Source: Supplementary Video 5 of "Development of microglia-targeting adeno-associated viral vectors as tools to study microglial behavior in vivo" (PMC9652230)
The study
The authors build AAV vectors meant to express genes in mouse microglia, using a 1.7-kb Iba1 promoter and target sites for two microRNAs (miR-9 and miR-129-2-3p), and test them in several brain regions, including by live imaging.

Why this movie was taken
It is part of the live imaging of cell shape in acute cerebellar slices, 7 to 12 days after the GFP vector was injected into the cerebellum. It shows the granule cell layer in one greyscale panel; brightness is GFP, which fills the labelled microglia and reports shape, not calcium. During the recording 100 µM ATP is added to the bath for about 1 min; its timing within this file is not known here. Spinning-disk confocal, 40x water-immersion objective, room temperature. Images in this series were taken every 2 to 6 s (exact interval for this movie not given); playback is 60 times real time. No clock or scale bar is visible in the first and last frames.

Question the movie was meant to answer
How do the shape and movement of labelled microglia and their processes compare before and after ATP is applied?

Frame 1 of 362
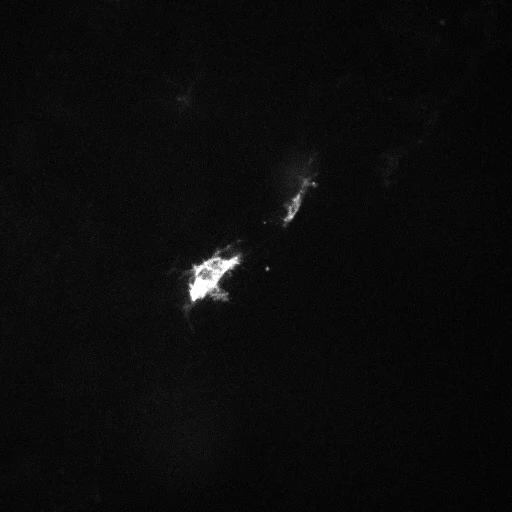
Microglia, the brain's resident immune cells, are sitting here among the densely packed granule neurons of the cerebellum, which are unlabelled and so appear only as darkness. Microglia normally survey their surroundings by extending and retracting actin-driven processes. ATP leaking from damaged cells acts on their purinergic receptors. In other preparations, a local ATP source draws processes toward it through P2Y12, whereas bath ATP arrives from all sides and offers little direction, so it may instead change ruffling, extension or retraction. The experiment asks which of these follows the brief pulse.

At the start, one strongly GFP-filled cell has a bulky, elongated body with short, ragged protrusions, a broad fringed lamella on one flank and a few thin processes from its ends. This compact form suggests a partly reactive microglia, perhaps primed by slicing or by the vector injection, though cerebellar microglia are known to be less ramified than cortical ones (PMC10198441) and much of the arbor may lie outside the optical section. The rounded dark areas within it are probably vacuoles or phagosomes, or gaps where it wraps around granule cells. A slimmer, dimmer neighbour, either a second cell or part of one, lies nearby, and a third, very faint cell with a few fine branches sits farther off. Motility cannot be judged yet, and nothing here indicates that ATP has arrived.

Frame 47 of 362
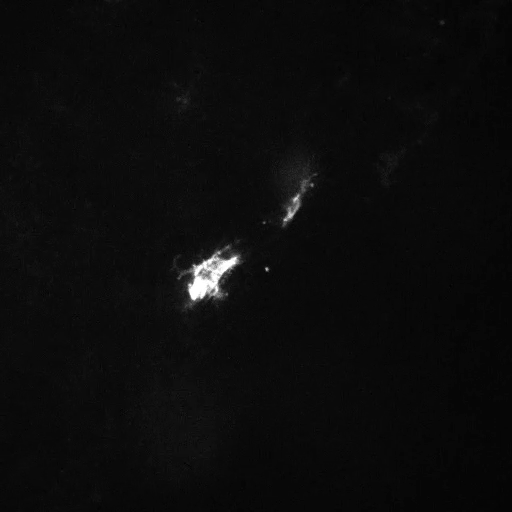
The bright microglia is remodelling its edge while its body stays put, extending on one side and withdrawing on others, as expected of surveillance driven by local actin turnover. The long, thin process at its lower end shortens and fades early in the interval, leaving a short, blurred stub. The flank lamella shrinks more gradually into a smaller, ragged fringe. Meanwhile, on the opposite side, faint processes become a sharper, branched pair, one with a hooked tip. Retraction and growth in the same cell suggest that protrusions are controlled locally, although thin processes moving in or out of the optical section could account for part of this.

The rounded dark areas in the body change outline but persist, which does not separate vacuoles from enclosed granule cells. The slimmer neighbour changes only modestly, mainly at its far tip. With no abrupt, cell-wide change, this looks like baseline motility, though ATP exposure cannot be excluded.

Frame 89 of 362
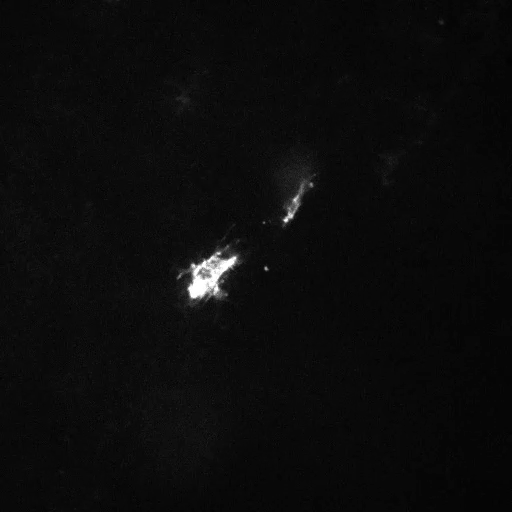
The bright microglia keeps exchanging one set of protrusions for another around an anchored body, so its surveillance continues without migration. The hooked branch of the pair noted earlier fades within the first half of the interval, while its partner persists as a short, blunt process. The blurred stub at the lower end also thins out. Meanwhile, a very fine, straight process emerges near the upper end and gradually reaches beyond the older fringe, and hair-like projections appear along the lower edge.

Their thinness suggests filopodia, which in other microglia are built from actin and promoted by cAMP, allowing close-range sampling without moving a whole branch. Part of the apparent exchange could still be processes tilting through the optical section.

The flank lamella now holds roughly its size, so its earlier shrinkage was not the start of a general collapse. The neighbour merely tightens at its far tip. Gains and losses remain local and gradual, with no synchronous response that would point to ATP arriving.

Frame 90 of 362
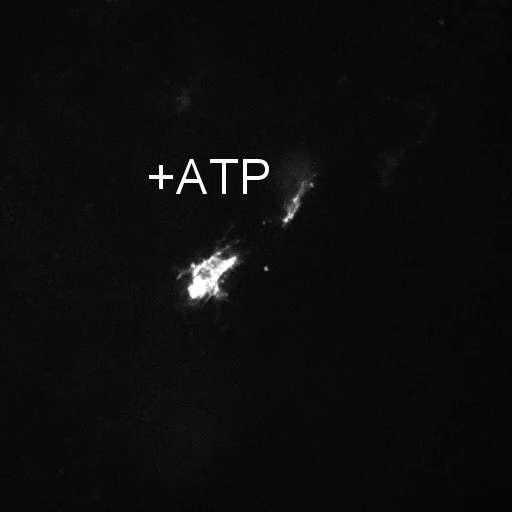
ATP application is now marked, but the microglia have not visibly responded. The bright cell keeps its anchored body, flank lamella, short blunt process and the fine process from its upper end, and the neighbour is essentially unchanged. This makes the earlier exchange of protrusions the pre-ATP baseline, settling the doubt about exposure left in the earlier notes.

One frame is too short to judge a shape response. The label may mark the start of the bath switch, and ATP must still diffuse into the slice, where ectonucleotidases such as CD39 are known to break it down towards ADP (the main P2Y12 agonist), AMP and then adenosine. In other microglia, purinergic receptors can trigger calcium signals within seconds, but GFP would not report these, and the actin remodelling that follows usually takes longer. The test is whether protrusions now change together across the cell, unlike the local gains and losses seen so far.

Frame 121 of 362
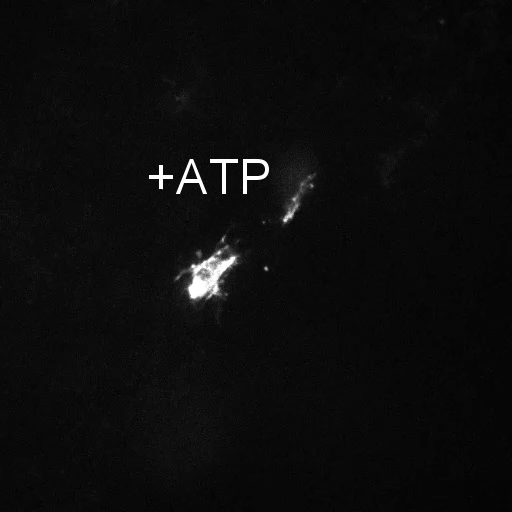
The bright microglia is starting to respond to ATP, because several protrusions begin to grow close together late in the interval after little net change earlier. Some 24 to 29 frames after the label appeared, a small rounded swelling rises just off its upper flank, and the fine process at its upper end becomes thicker and brighter toward the tip. The short process on the opposite side from the lamella also reaches slightly farther out, while the lamella thins into a sparser fringe. The fine process from the lower edge lengthens earlier and more slowly, much as such processes did before ATP.

Bulbous tips are known on microglial processes responding to ATP through P2Y12, where Gi signalling lowers cAMP and favours broader actin-rich tips over filopodia. That could explain the thickened process, but the swelling might also be a process end entering the optical section. A delay of about 1 to 3 minutes, given 2 to 6 s per frame, fits ATP diffusion followed by actin remodelling.

The body stays anchored, and the neighbour becomes only slightly thinner and more beaded. The amount of newly occupied area has only just risen above its pre-ATP range, so the response remains tentative.

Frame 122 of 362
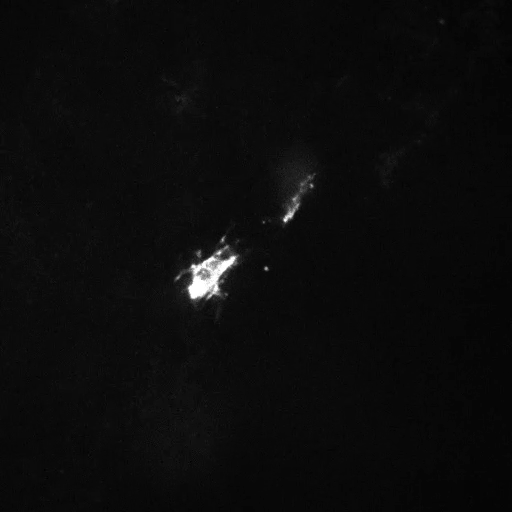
The ATP label has just gone, probably marking the switch to washout, and neither microglia visibly changes across this single frame. The bright cell keeps its anchored body, sparse lamella, short process on the opposite side, thickened upper-end process and the small swelling off its upper flank. The neighbour stays slender and beaded.

The label lasted 32 frames, so if it spans the roughly 1 min application, frames are about 2 s apart. That matches this study's calcium movies, which share the 60-fold playback and were recorded every 2 s, and puts the first growth within about a minute of the label appearing.

The end of bath delivery need not end signalling. ATP probably lingers in the slice while ectonucleotidases convert it to ADP and then adenosine, and actin remodelling can outlast receptor activation. Whether the swelling and the thickened process grow, multiply or fade will now help separate a real purinergic response from baseline exchange.

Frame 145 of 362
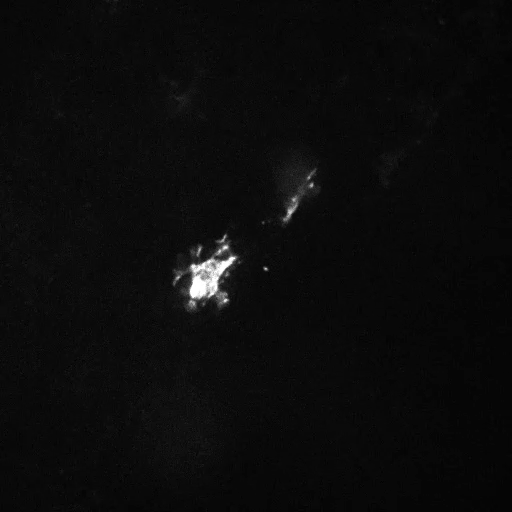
Both microglia now respond together, which makes a true ATP effect much more likely. The bright cell's first growth continues straight through the early part of the interval: the upper-flank swelling lengthens into a short process, the upper-end process takes on a forked tip, and the short process opposite the lamella thickens and extends. Then, within a few frames of each other, rounded, dim lobes push out from two places on its lower edge and more faintly beside that short process. The neighbour gains a similar faint lobe at its far tip at the same moment, while its own body starts to thin and dim. The fine lower process is lost as the lobes spread, and the bright cell's body stays anchored.

Broad, thin sheets on several sides fit ruffling without a directional cue. In cultured microglia, ATP and ADP drive ruffling through P2Y12, Gi and Rac-dependent actin assembly. Pressure-driven blebs are an alternative, though P2X7-driven blebbing usually needs more than 100 µM ATP.

The lobes begin some 46 to 50 frames after the label appeared, about 1.5 minutes at 2 s per frame, and by the end the cell's outline is about a fifth larger than before ATP. The response therefore builds in two steps, first at existing protrusions and then as lobes around the cell.

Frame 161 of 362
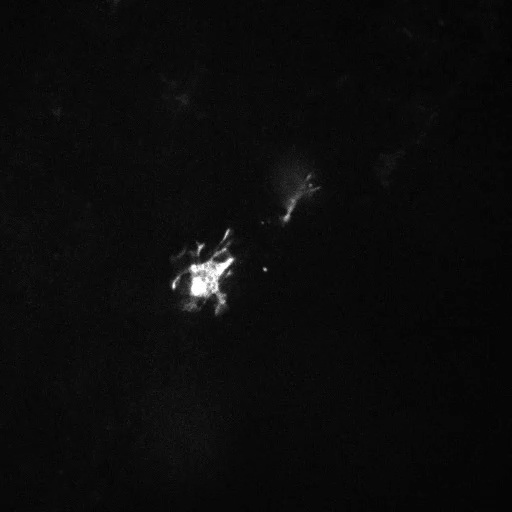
The bright microglia's ATP response moves from spreading into outgrowth, as its broad lobes become longer, better-defined processes on several sides of a still-anchored body. One lower lobe stretches steadily away from the cell into a stalk with a broad end, while the other flattens into a dim, irregular sheet. Opposite the old lamella, the short process becomes a continuous curved arm with a bright, swollen tip, and the faint lobe beside it gives way to a thin process. The upper-end process loses its fork and lengthens behind a thickened tip, and the neighbour's lobe resolves into splayed branches.

Blebs usually round up and retract, so lobes that develop into processes make actin-driven protrusion more likely. Sheets probably narrow as actin assembly concentrates at a few tips, although optical sectioning may sharpen some arms. Outgrowth on several sides suits bath ATP, and it continues after the label disappeared, suggesting lingering nucleotide or signalling that outlasts it.

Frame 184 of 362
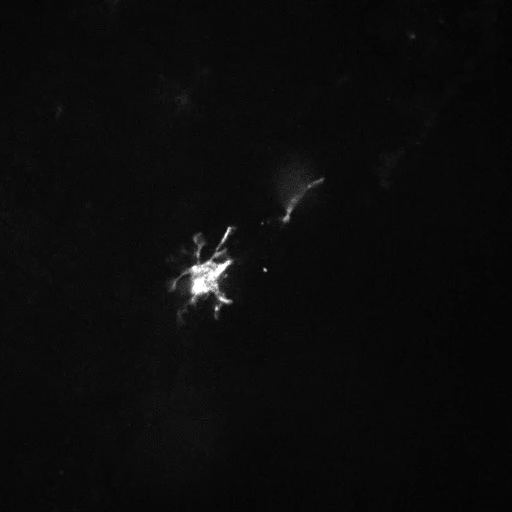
The bright microglia is turning its broad ATP-evoked protrusions into a more radial set of processes, refining the outgrowth as well as extending it. The lower stalk's broad end first resolves into two bright tips, then becomes a distinct fork, while the neighbouring sheet narrows into a dim process reaching farther from the body. Actin assembly probably persists at selected tips while the membrane between them withdraws.

The upper-flank process gradually opens its small fork into a rounded, ring-like ending. This resembles the bulbous tips linked to P2Y12 in other preparations, but rings and cups also form on microglia in this study's recordings without added ATP, so the shape alone does not show purinergic drive; a cup around nearby material is also possible. The upper-end process lengthens slightly and bends at its tip. Growth is not uniform: the curved arm's tip dims late and the thin process beside it fades, through retraction or loss from focus. The neighbour replaces its splayed branches with one longer process, so consolidation occurs there too.

Remodelling continues about 2 minutes after the label disappeared, assuming 2 s per frame, with the body still anchored.

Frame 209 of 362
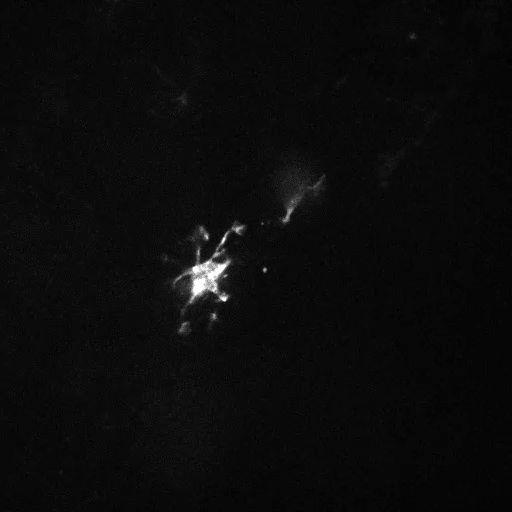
The bright microglia's ATP response now concentrates at process ends, as thin stalks carry swollen tips outward on several sides of the anchored body. The upper-end process bends first, then its tip broadens into an irregular bulb. The lower process that came from the sheet lengthens steadily, and late in the interval it gains a compact, bright bulb. Actin assembly is probably concentrated in these tips while the shafts stay narrow, much like the P2Y12-linked bulbous endings known elsewhere. The upper-flank ring becomes a broader, uneven lobe, which makes a stable cup around material less likely.

Not every branch gains. The lower fork breaks up: one arm shortens to a bright stub, while the other's tip persists but loses its visible link, probably because the shaft thinned or left the optical section. The curved arm loses its swollen tip and thins. The neighbour's far tip swells into a rounded end midway, thins again and then splays, so its tip too cycles between sheet and process. Farther off, the third, faint cell shows fewer of its fine branches, through retraction or loss from the optical section. Remodelling therefore continues about 3 minutes after the label disappeared, assuming 2 s per frame.

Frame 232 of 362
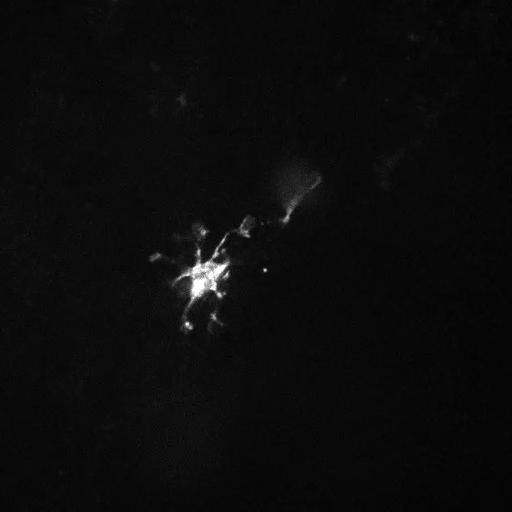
The bright microglia is still remodelling its ATP-evoked tips, with some opening into thin-walled cups while others compact. The upper-end process advances and bends, and early on its bulb widens into a hollow ending that persists. Actin-driven ruffles probably fold the membrane into this rim. It may be curling around an unlabelled granule cell or sampling fluid by macropinocytosis, but GFP shows no uptake.

Beyond the curved arm, a faint patch steadily brightens and shifts outward, becoming a bulb on a thin stalk, so new outgrowth continues unless the process is also rising into focus. The lower bulb shrinks to compact bright spots on a clearer shaft. The fork's detached-looking tip regains a faint link to the cell and sprouts fine branches, so that arm was probably never severed, while the stub beside it shrinks.

The neighbour loses its splay and keeps one curved process. Nearly 4 minutes after the label vanished, at 2 s per frame, neither cell has returned to its pre-ATP form, and the bright cell's outline is still about a quarter to two-fifths larger than before ATP.

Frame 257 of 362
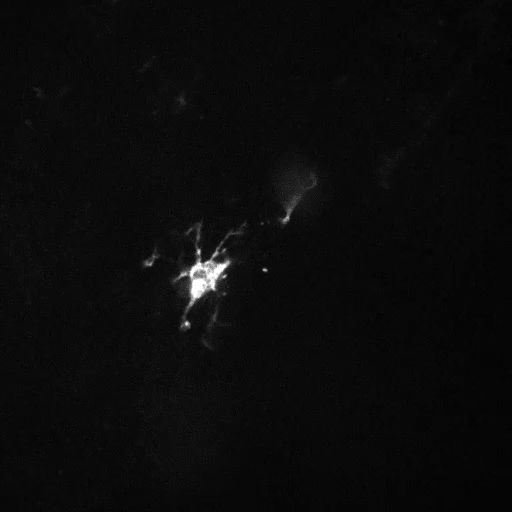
The bright microglia is trading broad ATP-evoked tips for thinner ones while keeping most of its new reach, so the response may be starting to wane. The upper-end cup narrows through the middle of the interval into a fine, forked tip. Over the same period the upper-flank lobe stretches, then thins into a hooked branch. The cup closes without leaving a rimmed dark space, which argues against lasting engulfment of a granule cell, although the granule cell itself would be invisible. Loss of outline area overtakes gain about 10 frames into the interval. Falling nucleotide could weaken the Gi drive for ruffling, and adenosine acting through Gs-coupled receptors could raise cAMP and favour slender tips, but GFP cannot test this.

The change is not uniform. The lower branched process loses its bright branch point yet extends a faint new tip farther out. The bulb beyond the curved arm reshapes and sprouts a fine projection, and the other lower tip stays bulbous, now ring-like. A rounded dark area in the body becomes clearer, through vacuole growth or a focus shift. The neighbour only curls its far tip. About 4.5 minutes after the label vanished, at 2 s per frame, the branched form persists.

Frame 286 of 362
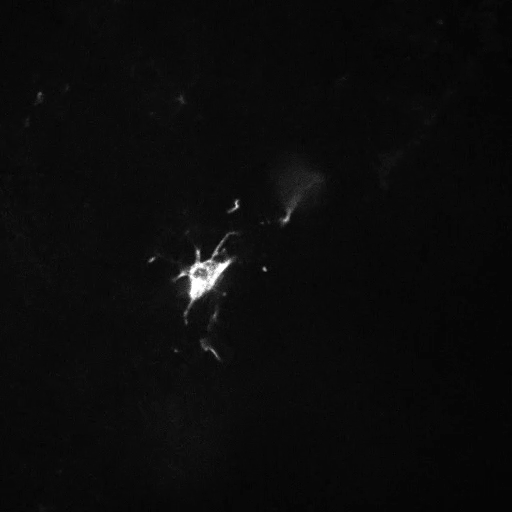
The bright microglia is pulling in or thinning much of its ATP-evoked outgrowth near the body while a few distant tips still advance, so the response is waning unevenly. The upper-flank hooked branch fades to a short stub, but a faint trace of its tip remains, so thinning or a focus shift may account for part of this. The upper-end process loses its fork, leaving a smooth, bent shaft. The ring-like lower bulb shrinks to a thin end, and the bulb beyond the curved arm compacts to a small spot. Loss of several swollen tips fits weakening Gi-driven ruffling as nucleotide is cleared.

The far tip of the lower branched process, by contrast, sharpens and lengthens into a bright, curved end beyond its dim shaft. A separate hooked segment also emerges between the two cells, faint at first, then crisp, and other small hooked segments sharpen far off, beyond the third, faint cell. They are probably processes rising into the optical section, but their parents are unclear. The neighbour's far tip blurs, perhaps by leaving focus. Some 5.5 minutes after the label vanished, at 2 s per frame, the body remains anchored.

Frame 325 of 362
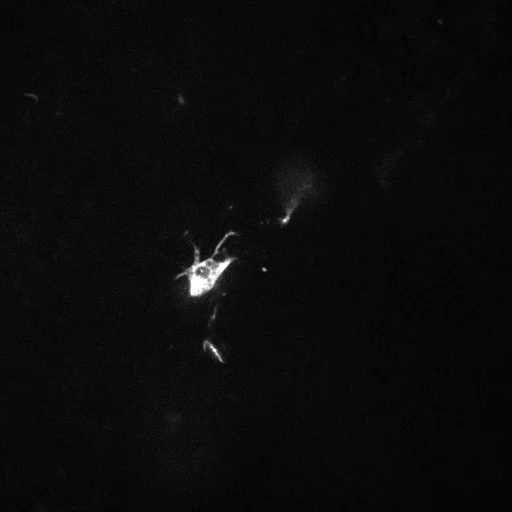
The bright microglia keeps withdrawing ATP-evoked reach, but branch by branch. Its lower process, whose ring-like bulb had already shrunk, shortens steadily back into the body over about the first 25 frames, leaving a smooth, rounded pole. Progressive shortening toward the base suggests true retraction, probably by actin disassembly with myosin pulling, rather than loss of focus. The bulb beyond the curved arm vanishes early, and the hooked segment between the cells fades more slowly; either could also have left the optical section.

The upper-flank stub, however, becomes a thin branch again late in the interval, reaching a faint tip that was already present. The upper-end process stays nearly fixed. The far lower tip stays active: a dim fold opens beside its bright edge and fades again over roughly half a minute, and the edge then bends into a sharper hook. Small ruffles therefore continue there, although lobes around the body have not returned. Nearly 7 minutes after the label vanished, at 2 s per frame, the bright cell's outline is back near its pre-ATP size but with a different layout, while the neighbour and the bright cell's body remain in place.

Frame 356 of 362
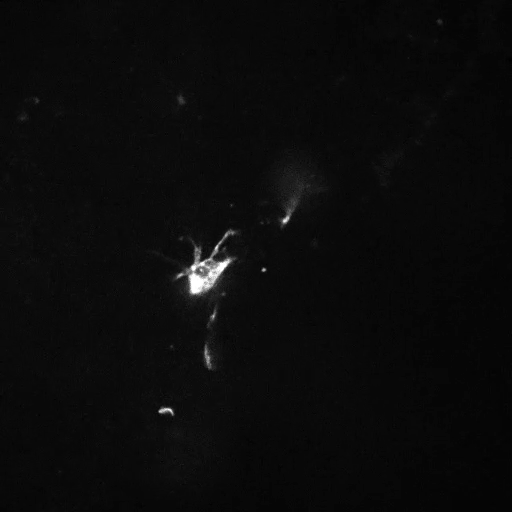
The bright microglia still makes sheet-like ruffles, but now at the tip of one distant process rather than around its body. The hooked end of the far lower process opens gradually into a thin, dim veil over about 20 frames, then folds or narrows within the last few frames into a slender, slightly curved end. That cycle of about a minute, at 2 s per frame, fits branched-actin (probably Rac-driven) spreading followed by collapse, so ruffling has become local rather than ceasing.

Farther out, a diffuse patch condenses into a crisp, curved segment. A process tip has probably risen into the optical section or compacted there, but its parent cell is not visible. A very faint, fine process also lengthens from beside the body's short process, resembling the filopodia seen before ATP.

The upper-end process and neighbour barely change. Nearly 8 minutes after the label vanished, the anchored cell mixes baseline-like sampling with a process layout that differs from its pre-ATP form.

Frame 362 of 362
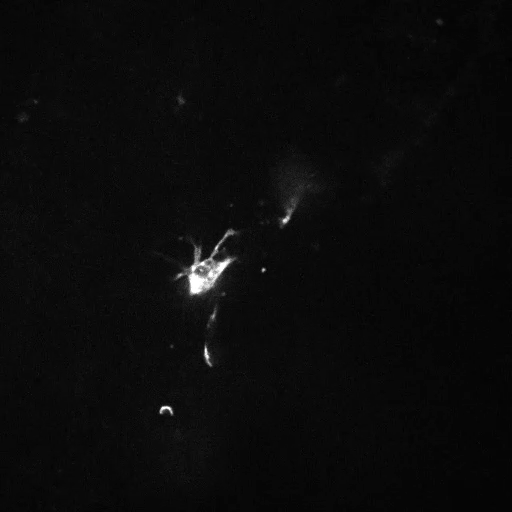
The bright microglia's activity is now confined to its distant tips, while its body and near processes hold still. The far lower process keeps condensing, its veil-like end sharpening into a thin, bright sliver over about 12 s at 2 s per frame, which continues the ruffle's collapse rather than starting a new extension. Farther out, the curved segment of unknown parentage rounds from a lopsided hook into an even arch. It is probably a thin sheet seen edge-on, curling as a ruffle or around something unlabelled, though no enclosure is visible.

Across the movie, local exchange of protrusions before ATP gave way to near-synchronous lobes on both cells, outgrowth on several sides, and then uneven withdrawal, without the bright cell's body migrating. About 8 minutes after the label vanished, the bright cell has not regained its starting form. That fits a non-directional purinergic response, but one pulse, few cells and one optical section cannot identify the receptor or exclude slow drift.

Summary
Microglia sample tissue with actin-driven protrusions, and ATP or its breakdown products can change that activity through purinergic receptors. GFP reports only shape here. Times assume 2 s per frame. The 32-frame label and the study's calcium movies at the same playback speed support this, but the interval is not stated, and the ATP label in another GFP movie of the study outlasts a 1 min pulse.

For the first 3 min (frames 1–89), the bright cell exchanged short protrusions, a flank lamella and fine filopodia-like processes around a stationary body, with gains and losses balanced. The label spanned frames 90–121 (about 3–4 min). Growth began before it ended, at the upper flank and upper-end process (frames 114–119), and continued without a pause. At frames 136–140 (about 4.6 min) dim lobes appeared on several sides of the bright cell and at the neighbour's tip. By 5.4–6.1 min (frames 161–184) the lobes had become radial processes, many with swollen, forked or ring-like ends. Near 7.7 min (frame 232) some tips opened into cups, and the cell's outline was about a quarter to two-fifths larger than before ATP. From about 8 min loss exceeded gain: tips thinned and several branches shortened or faded, while one distant tip advanced. By about 10.4 min (frame 312) the outline was near its starting size. At 12 min (frame 362) the cell remained anchored, but its process layout differed from the start.

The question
The movie answers partly. Before ATP (frames 1–89), the bright microglia gained and lost short protrusions locally. Afterwards it grew first at existing protrusions (frames 114–135), formed lobes almost together (frame 145), then made longer processes on several sides with enlarged tips (frames 161–232), followed by uneven thinning and withdrawal (frames 257–325). Turnover of the cell's outline (area gained plus lost over 15 frames) rose about fourfold after ATP and was still about twice baseline at the end. Frame 89 against frames 184 and 232 shows the contrast best. The body did not migrate, and outgrowth had no single direction, as expected for bath ATP. The timing and the neighbour's concurrent change support an ATP effect, and a second ATP recording from the study also shows new outgrowth and broad tips after the label appears. The neighbour's response was smaller, and it thinned and dimmed meanwhile; a third, faint cell lost its fine branches. Process speed was not measured, and a single optical section, few cells and no vehicle control leave a flow effect or local focus changes possible.

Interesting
1. The response came in stages: existing protrusions grew within about a minute of the label appearing, clear lobes followed about 1.5 min after it, and these narrowed into stalks. Broad Rac-driven ruffling may consolidate into selected processes. I am fairly sure of the sequence, unsure of the mechanism. Volumetric imaging with an actin reporter, P2Y12 block and Rac inhibition would test it.

2. Tips opened into rings and cups and then collapsed (frames 184–257), and a detached-looking arch rounded up at the end (frames 356–362). These could be ruffles, macropinocytic cups or brief contacts with unlabelled granule cells. Similar bulbs, rings and cups appear in the study's recording of basal motility, so here the new feature after ATP is their coordinated onset and number, not their shape. I am confident of the shapes, but not of uptake or of the arch's parent cell. Fluorescent dextran and labelled granule cells, imaged in z-stacks, would help.

3. Late on, a lower process shortened into the body while another kept a distant tip that ruffled repeatedly (frames 292–356), so branches may be controlled separately. Confidence is moderate, because focus contributes. Longer volumetric recordings with adenosine-receptor or ectonucleotidase blockers could show whether nucleotide breakdown shapes this recovery.

